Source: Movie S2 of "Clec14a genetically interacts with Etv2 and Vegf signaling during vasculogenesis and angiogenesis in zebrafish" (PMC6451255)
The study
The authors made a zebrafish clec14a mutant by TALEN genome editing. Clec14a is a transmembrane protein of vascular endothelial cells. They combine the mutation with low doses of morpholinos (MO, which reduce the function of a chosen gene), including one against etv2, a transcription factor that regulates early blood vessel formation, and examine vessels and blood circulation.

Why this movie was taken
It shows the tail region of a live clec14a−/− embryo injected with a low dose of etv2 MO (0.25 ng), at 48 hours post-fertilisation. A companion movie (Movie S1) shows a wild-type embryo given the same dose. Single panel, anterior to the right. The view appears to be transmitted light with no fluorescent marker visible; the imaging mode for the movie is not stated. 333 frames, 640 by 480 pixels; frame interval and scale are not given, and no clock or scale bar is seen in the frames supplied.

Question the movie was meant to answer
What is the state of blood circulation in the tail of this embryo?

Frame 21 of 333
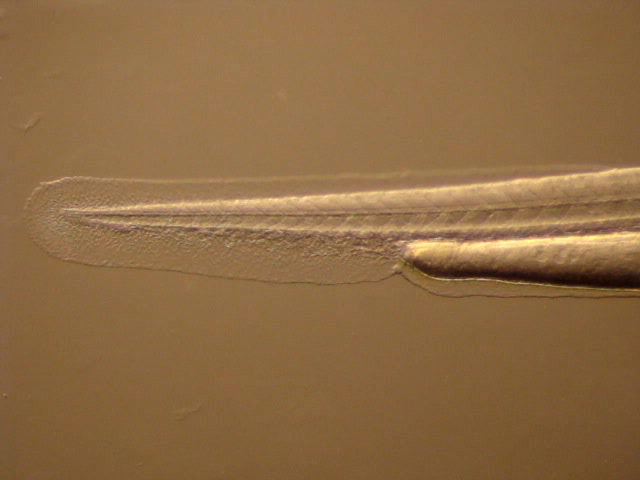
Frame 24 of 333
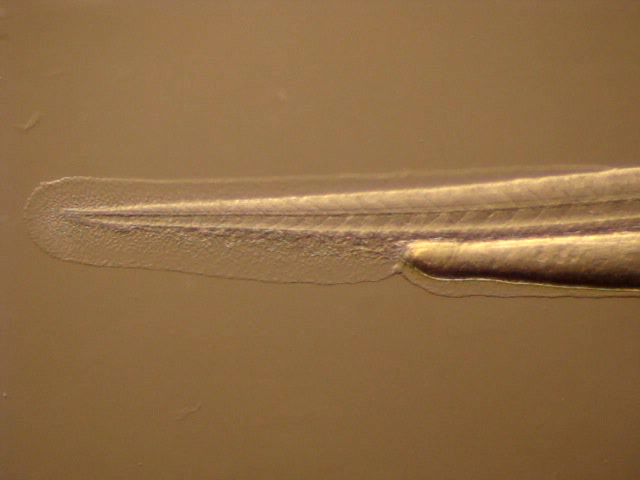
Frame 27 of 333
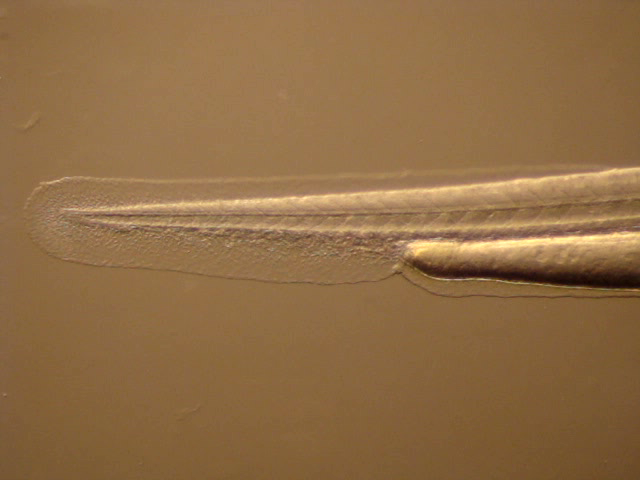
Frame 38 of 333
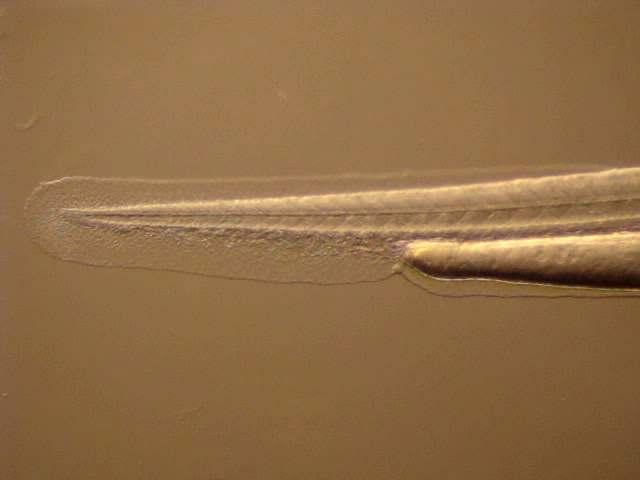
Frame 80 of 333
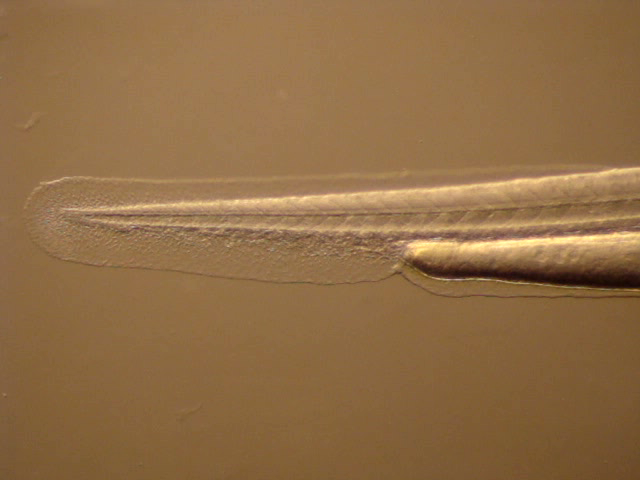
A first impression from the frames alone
Blood runs a shortened trunk loop and turns back at one fixed level instead of failing along the whole axis. The notes from closely spaced frames record tailward cells under the notochord and headward cells above the yolk extension, both ending near the same level, which does not advance by frame 332. The contact sheets are too coarse to confirm the streams independently, but the tail behind that level looks the same throughout. The background asks only about the state of circulation; a sharp posterior limit with flow preserved ahead of it is more specific than 'no circulation'. Inference: an artery-vein connection ahead of the anal opening shunts blood back, either because the posterior vessels are closed or because the shunt offers a lower-resistance path and starves them. Shunts of this kind are known from other zebrafish vascular mutants, so the novelty would be the link to this gene combination.

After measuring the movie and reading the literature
Blood turns back before reaching the tail
In one zebrafish embryo whose movie is captioned as showing no circulation, blood flows down the trunk and back again but both streams end about five body segments ahead of the anal opening, and beyond that only a few cells are seen, rocking in place.

What could not be shown comes first. No blood cell was followed round the bend, and a test for cells crossing between the two streams was no better than noise. There is no vessel marker or tracer, and only one embryo of this genotype.

What is seen is still clear. This clec14a mutant, given a low dose of etv2 morpholino, is captioned "Absent blood circulation". Yet two lines of cells move above the yolk extension. The upper, in the position of the aorta, runs tailward; the lower, in the position of the cardinal vein, runs headward. With all frames pooled, both end near x = 530-545. That is about five somites ahead of the anal opening, taking 26 pixels per somite. Split into six windows, the headward stream is detected at x 540-548 in five, and the fainter tailward stream anywhere in four. Neither is detected in any window between x 380 and 532.

How much onward flow might be missed? The embryo's own streams, copied into that gap, are clearly recovered at full strength, marginally at half strength, and not if present a tenth of the time. Steady onward flow as strong as the loop is therefore excluded; occasional cells are not. In Movie S1, the wild-type embryo with the same morpholino, blood runs almost to the tail tip.

The best explanation is an artery-to-vein connection at that level, about 0.7. The supporting inference is that headward flow begins behind the last intersegmental vessel with activity above background. A minor intersegmental loop may coexist.

The first reader missed that the region behind the turn is not wholly still. Of five isolated spots there, three beat in the heart-rate band more strongly than all caudal control patches, and two more strongly than all muscle patches as well; two are marginal. One later stops, and one drifts off frequency. If these are trapped cells, some lumen behind the turn receives pressure. Whether a blockage caused the detour or the detour starved the tail is untested.

The paper reports normal, partial or absent circulation without defining the classes (Fig. 4p). Fig. 4d, another embryo, shows axial endothelium continuing into the tail. It mentions no shortened loop. Of the papers opened, VE-cadherin knockdown is nearest outside the source: cells blocked and pulsating, but in head vessels. From memory, short circuits between aorta and vein are a known defect in zebrafish. What is new is the level at which flow ends in this embryo, plus a caution about its caption. Fig. 4p also shows defective circulation in most wild-type morphants, so no link to clec14a is claimed.

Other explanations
1) No circulation, as captioned: rejected for the trunk in view, fits the lack of visible net flow in the tail. 2) Sparse blood continues past the turn undetected: 0.15; flow at a tenth of the time would be missed. 3) Return by intersegmental vessels: 0.1. Vessels at x 568-572 and 624-628 show activity and weak opposite vertical signals (+0.06 to +0.08, -0.03 to -0.05), so a minor loop may exist; a weak vessel caudal to x 560 is not excluded. 4) Streams leave the focal plane: 0.05; single spots are visible beyond the turn and Movie S1 shows flow over the yolk extension with the same setup. Rivals 2 and 3 can partly coexist with a shunt. 5) Clot or closed caudal vessels as first cause: compatible, not separable. 6) Spots are compression noise or tissue motion: unlikely for x 476 and 394 (18.6 and 9.8 against null maxima 3.6 and 7.6), possible for 515 and 412 in this test, although 515 rocks visibly in the kymograph.

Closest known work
Nearest opened: PMC6451255 (same embryo): partial or absent axial circulation is reported; what is left is only where this one embryo's flow ends. PMC2685470 VE-cadherin knockdown (opened, passages): same = partial loss of an endothelial gene reduced in this cross, cells blocked and pulsating (in cranial vessels), fewer trunk blood cells; differs = failure of closure at the heart, no trunk turnback in the passages read. PMC3598951 hoxd4a morphants (opened, passages): sparse, halting tail flow at 48 hpf, separate open aorta and vein. PMC11441982 Akt mutants (opened, passages): aorta-vein segregation defect resolved by 48 hpf with circulation maintained. PMC3277282 rbm24 (opened, passages): reduced circulation and axial vessel defects. PMC8863375, PMC2448381, PMC7271194 (no word matches), PMC4149531 and PMC8539546 (matches irrelevant). From memory, unopened leads: Notch-pathway and Sox7/Sox18-depleted zebrafish with aorta-vein fusions or short loops; Pham et al. 2007 on etv2/ETS factors.

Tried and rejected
Raw frame differences: dominated by compression blocks. Following single cells round the bend: too noisy; vertical crossing signal between the streams: no better than noise and inconsistent in sign. Pixelwise beat map: fluid maxima reach 8.3, so patch tests with nulls were used instead. The 0.43 cycles/frame peak also occurs in caudal tissue and was treated as non-biological. Ten literature searches found no paper describing this loop for etv2 or clec14a; they match titles and abstracts only. Corrected from my first report: 5 of 6 windows became 4 of 6; the blanket 10-15% detection limit became a weaker limit for sparse flow; 'several' pulsating cells became 3 of 5.

